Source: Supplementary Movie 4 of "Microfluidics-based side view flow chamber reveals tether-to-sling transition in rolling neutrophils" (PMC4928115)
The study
The authors built a silicone microfluidic flow chamber in which rolling cells can be imaged from the side or from below at high resolution. They perfuse mouse bone marrow neutrophils over P-selectin at high wall shear stress (about 6-10 dyn/cm2) and study two kinds of thin cell extension already known from earlier work: tethers, membrane tubes behind a rolling cell, and slings, found in front of it.

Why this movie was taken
It is a bottom-view recording, to compare with the side view. A live wild-type mouse neutrophil rolls on the coated bottom surface and is filmed by confocal microscopy. Green is a fluorescent cell-surface label, probably a membrane dye (DiO or Cell Mask Green); which one is not stated for this movie. Only material within a thin optical section is visible. Single panel, about 10 frames per second, clock from 0.0 to 2.5 s, scale bar 8 µm. Flow direction is not marked here; in the paper's bottom-view figure cells roll left to right.

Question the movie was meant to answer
What can be seen, from below, of the thin extensions behind and in front of a rolling neutrophil, and how do they change over time?

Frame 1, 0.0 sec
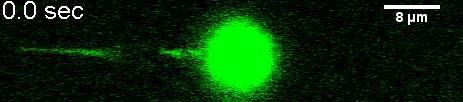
A neutrophil is rolling under high shear, held to the surface by bonds between PSGL-1, carried on the tips of its microvilli, and the P-selectin coating. These bonds form and break within fractions of a second, so the cell turns forward as rear bonds fail and new ones form beneath it. From other work, a loaded rear bond can pull plasma membrane off the cortex into a thin tube, the tether. It lengthens as membrane flows into it, lowering the force per bond and so helping the cell roll steadily. A tether that detaches can swing round to the front and become a sling, which the cell then rolls over. The movie asks how much of this is visible near the substrate.

The neutrophil now has membrane stretched along one side only, reaching about 27 µm from its edge, more than twice its roughly 10 µm width. If it rolls as in the paper's figure, this is its trailing side, and the straight, flow-aligned strands are tethers under tension. A dim gap of 5-6 µm separates the far strand from a short one at the cell. One tether may leave the optical section there, or there may be two with different anchors. No sling is visible ahead, though one lying above the section would be missed.

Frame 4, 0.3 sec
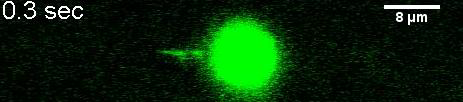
The neutrophil loses one tether while another keeps holding it. The end of the long tether farthest from the cell jumps about 12 µm toward it within 0.1 s, and by 0.2 s the strand is gone from the section. The likely cause is failure of its anchoring P-selectin–PSGL-1 bonds, after which stored tension and fast near-wall flow carry the freed membrane downstream. That the strand moves toward the cell supports its being the trailing side.

The short tether's tip barely moves while the cell advances roughly 0.6 µm, about 2 µm/s, so this tether is probably still bonded to the surface and lengthening slightly as membrane is drawn into it. Its separate fate favours two tethers with different anchors over the single-tether reading of the earlier gap.

The cell does not lurch forward, which suggests the remaining bonds carry the load. The released tether may be swinging over or around the cell, above this section. No clear sling is yet visible ahead, so its conversion into one is not shown.

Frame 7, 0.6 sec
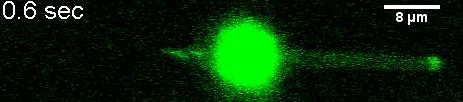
The neutrophil now has a sling: a long membrane extension streaming ahead of it. It appears within 0.1 s, already about 23 µm long, much too fast for cytoskeletal growth, so flow must have swept preformed membrane into this section. The freed tether is the likely source, since it reached about 27 µm and vanished about 0.2 s earlier, but the swing itself is not seen, and another extension descending from above is possible.

The sling lies straight downstream, which supports the assumed flow direction. Its shaft is faint and broad, probably because it lies partly out of focus or flutters during each scan, suggesting it is not yet bonded along its length. The brighter tip, about 2 µm across and sharper after 0.4 s, may be pooled membrane or simply nearer the focal plane.

Meanwhile the rear tether persists, with little change in length. The cell creeps forward by only about half a micrometre, so it has not yet rolled over the sling.

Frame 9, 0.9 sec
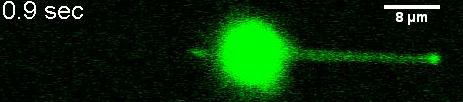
The neutrophil steps forward as its remaining rear tether begins to give way, while its sling settles ahead of it. The cell moves about 0.5 µm between 0.6 and 0.7 s and nearly 0.4 µm more by 0.9 s, roughly 4 µm/s against 1 µm/s just before. The tether's tip holds still until 0.7 s, then within a single frame sits about 4 µm nearer the cell, leaving just over half its length visible, so the farthest P-selectin bonds have probably failed. Because the forward step starts first, bonds beneath the cell may have let go and passed their load to the tether. The step is small beside the roughly 2 µm jumps reported when single tethers break (PMC8230032), so other bonds probably still share the load. The remnant may be held by a second attachment closer to the cell, or be caught in mid-recoil.

During the same step, at 0.7 s, the cell grows a shoulder on its front flank, about 2 µm to one side of the sling's base. The cortex has probably deformed or turned into view there.

The sling's shaft narrows to about half its earlier apparent width while its total signal changes little, which fits less flutter better than new membrane entering the section. Its tip barely moves while the cell advances, so the visible sling shortens by about 1 µm. A tip carried freely with the cell should have advanced too; this one may be bonded to P-selectin, though so small a difference cannot prove it. A faint second strand beside the sling at 0.7 s lasts one frame and cannot be identified.

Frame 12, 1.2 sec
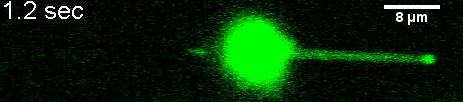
The neutrophil stays tethered while its sling shortens ahead of it. The rear tether's tip holds its place for 0.3 s as the cell, slower again, creeps forward about half a micrometre. That argues against mid-recoil and favours a remnant held by a surviving attachment closer to the cell. Between this strand and the cell the tether fades, perhaps because it slopes up out of the section.

The sling's tip moves steadily about 0.7 µm back toward the cell, against the presumed flow, while the tether tip stays put, so stage drift is unlikely. The earlier suggestion that the sling tip is firmly bonded to P-selectin now looks weaker. Membrane tension may be drawing the tube back into the cell. The shoulder on the cell's front has shifted until it sits at the sling's base, where it projects more than half a micrometre beyond the cell's round outline, so the cortex there may be under load from the sling. Tilting of the sling out of the section could also shorten what is visible. Its shaft is clearer, suggesting it lies flatter or flutters less, but bonding along it is not shown.

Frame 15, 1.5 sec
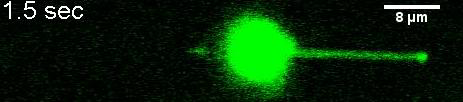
The neutrophil appears to be drawing membrane back from its sling while a rear bond still holds it. The sling's tip moves about 1.0 µm toward the cell, a little over 3 µm/s and faster than before, while the cell advances only about 0.3 µm. Rolling onto a bonded sling would leave the tip still in place, so the sling seems to slide freely and is probably not held at its tip. Tilting now looks less likely too: shortening a flat, 20 µm sling this much would lift the tip several micrometres, yet it stays sharp.

Probably membrane tension and adhesion to the cortex pull lipid back into the cell, outweighing flow drag, which weakens close to the wall. In other work, neutrophil tethers lose some ability to retract once strongly pulled, yet even long ones can retract given time (PMC8230032). The tip's compact swelling persists, so the tube seems to shorten from its base rather than collapse at the end.

The rear tether's tip stays fixed, so its remaining anchor still holds.

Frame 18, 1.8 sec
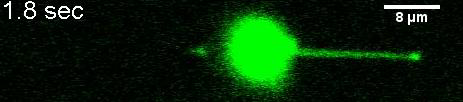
The neutrophil keeps drawing in its sling at a near-constant rate while its own advance almost stops. The sling's tip moves back another 1 µm, about 3.5 µm/s, in similar steps from one tenth of a second to the next, so the speed-up noted earlier has levelled off. The sling is now about 18 µm long, against 23 µm at first. A steady, slow retraction suggests that membrane tension only slightly exceeds what opposes it: flow drag, the viscous cost of moving lipid past the cortex, and perhaps brief P-selectin bonds along the shaft. A tip that was firmly anchored would not slide like this.

The cell itself advances only about 0.2 µm, down from 0.6 µm in the first interval, and the rear tether stays in place. Its bonds, including unseen ones underneath, are probably balancing the flow. The front bulge persists; a thin tube holds too little membrane to build it, so local cortical deformation is more likely.

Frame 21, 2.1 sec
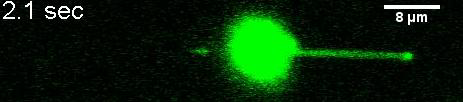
The neutrophil keeps reeling in its sling while it stays almost parked on its remaining bonds. The sling's tip slides back another 1.1 to 1.2 µm in even steps, about 3.6 µm/s, and the sling is now about 16 µm long, roughly a third shorter than when it appeared. Winding onto a turning cell cannot explain this: the cell advances only about 0.2 µm, so rolling without slip would take up a similarly small length. Lipid being drawn through the sling's base into the plasma membrane remains the better explanation.

Retraction neither slows nor clearly speeds up as the sling shortens; the difference from the previous 0.3 s is within the measurement error. A steady rate suggests that whatever drives and resists the sliding, probably membrane tension against drag, is changing little. The smooth motion gives no sign of strong P-selectin bonds catching the shaft, although brief ones could go unseen.

The rear tether's tip shows no clear shift, so its anchor probably still holds.

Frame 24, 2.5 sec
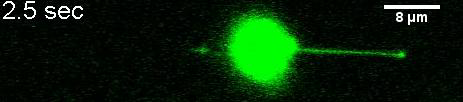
The neutrophil's sling keeps retracting at nearly its earlier pace until the last frame, while the cell stays parked. The tip moves back about 1 µm in all, with steps of about 0.4 µm per frame up to 2.4 s, close to 4 µm/s as before, and then only about 0.15 µm, leaving the sling about 15 µm long. Any slowing is therefore confined to a single final step.

In that same last frame the shaft abruptly narrows to about two-thirds of its apparent width, and its tip looks smaller. The tube is probably thinner than the microscope resolves, so the drop in width is likely to mean less flutter. Flutter alone does not explain everything, however, because the shaft's total signal also falls by about a third: part of the sling may have left the optical section, or the tube may truly hold less membrane. Slowing and steadying together could mean the sling is settling onto P-selectin and starting to bond, but one frame cannot show that.

The rear tether's tip keeps its place, so its anchor probably still holds. The movie thus ends with tether and sling present together, before the cell has rolled over the sling.

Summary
A neutrophil rolls on P-selectin because bonds to PSGL-1 form beneath it and fail behind it. From other work, loaded rear bonds draw out membrane tethers, which lower the force per bond; freed tethers can become slings ahead of the cell (PMC8230032). Here, at 0.0 s, tether membrane reaches about 27 µm behind the cell, if flow runs as in the paper's figure. By 0.2 s the far strand has recoiled and left the section, probably after its bonds failed, while a shorter tether remains. Around 0.4 s a sling about 23 µm long appears ahead of the cell within 0.1 s, too fast for cytoskeletal growth. Between 0.6 and 0.9 s the cell steps forward by about 0.9 µm, a shoulder appears on its front, and the rear tether shortens within one frame to a remnant, which then stays fixed. The cell then slows until it is nearly parked, so its remaining bonds, including unseen ones, probably balance the flow. Meanwhile the sling shortens to about 15 µm by 2.5 s, partly through early cell advance but mainly because its tip slides back, at a near-constant 3 to 4 µm/s from about 1.2 s until the last frame.

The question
Partly answered. From below, tethers appear as thin, flow-aligned strands behind the neutrophil (0.0 s) and a sling as a long, straight extension with a brighter tip ahead of it (0.6–2.5 s). Both kinds coexist from about 0.4 s. The tethers are lost in sudden steps (0.0–0.2 s and 0.7–0.9 s), whereas the sling appears abruptly, then shortens gradually and looks sharper (compare 0.6, 1.2 and 2.5 s). A tether-to-sling conversion fits the order and lengths, but the swing is never seen, probably because it is fast and happens above the thin section. The paper's side-view movie supports this: there a long rear tether is replaced within one frame by a sling streaming ahead at about mid-cell height. The cell does not roll over the sling here, and bonding along the sling is not shown. Gaps in strands may be out-of-section membrane.

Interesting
First, the sling's tip retracts about 5 µm between 0.6 and 2.5 s, toward the cell and against the presumed flow. Membrane tension may pull lipid back into the cell. By contrast, the side-view movie's sling, streaming well above the wall, lengthens by about 2.5 µm in 1.1 s, so the balance between flow drag and tension may depend on height. I am fairly confident of the shortening, less of the cause. Fast three-dimensional imaging would exclude tilt; varying shear or P-selectin density would test drag and bonding.

Second, a bulge appears on the cell front at 0.7 s, about 2 µm to one side of the sling, and lies at the sling's base from about 1.1 s onward. This could be cortex deformed under load, or a part of the cell turning into the section. Confidence is low to moderate. Imaging F-actin with a membrane marker, with and without latrunculin, would help separate these.

Third, the two losses of tether membrane have different consequences. The cell shows no clear change of speed after the first, but around the second it moves at roughly 4 µm/s for about 0.2 s before slowing. That step begins one frame before the tether visibly shortens, so failure of bonds beneath the cell may have loaded the tether. The brief speed-up and later slowing are clear, the cause uncertain in one cell. Footprint imaging by TIRF of labelled PSGL-1, aligned to tether breaks in many cells, would test this.

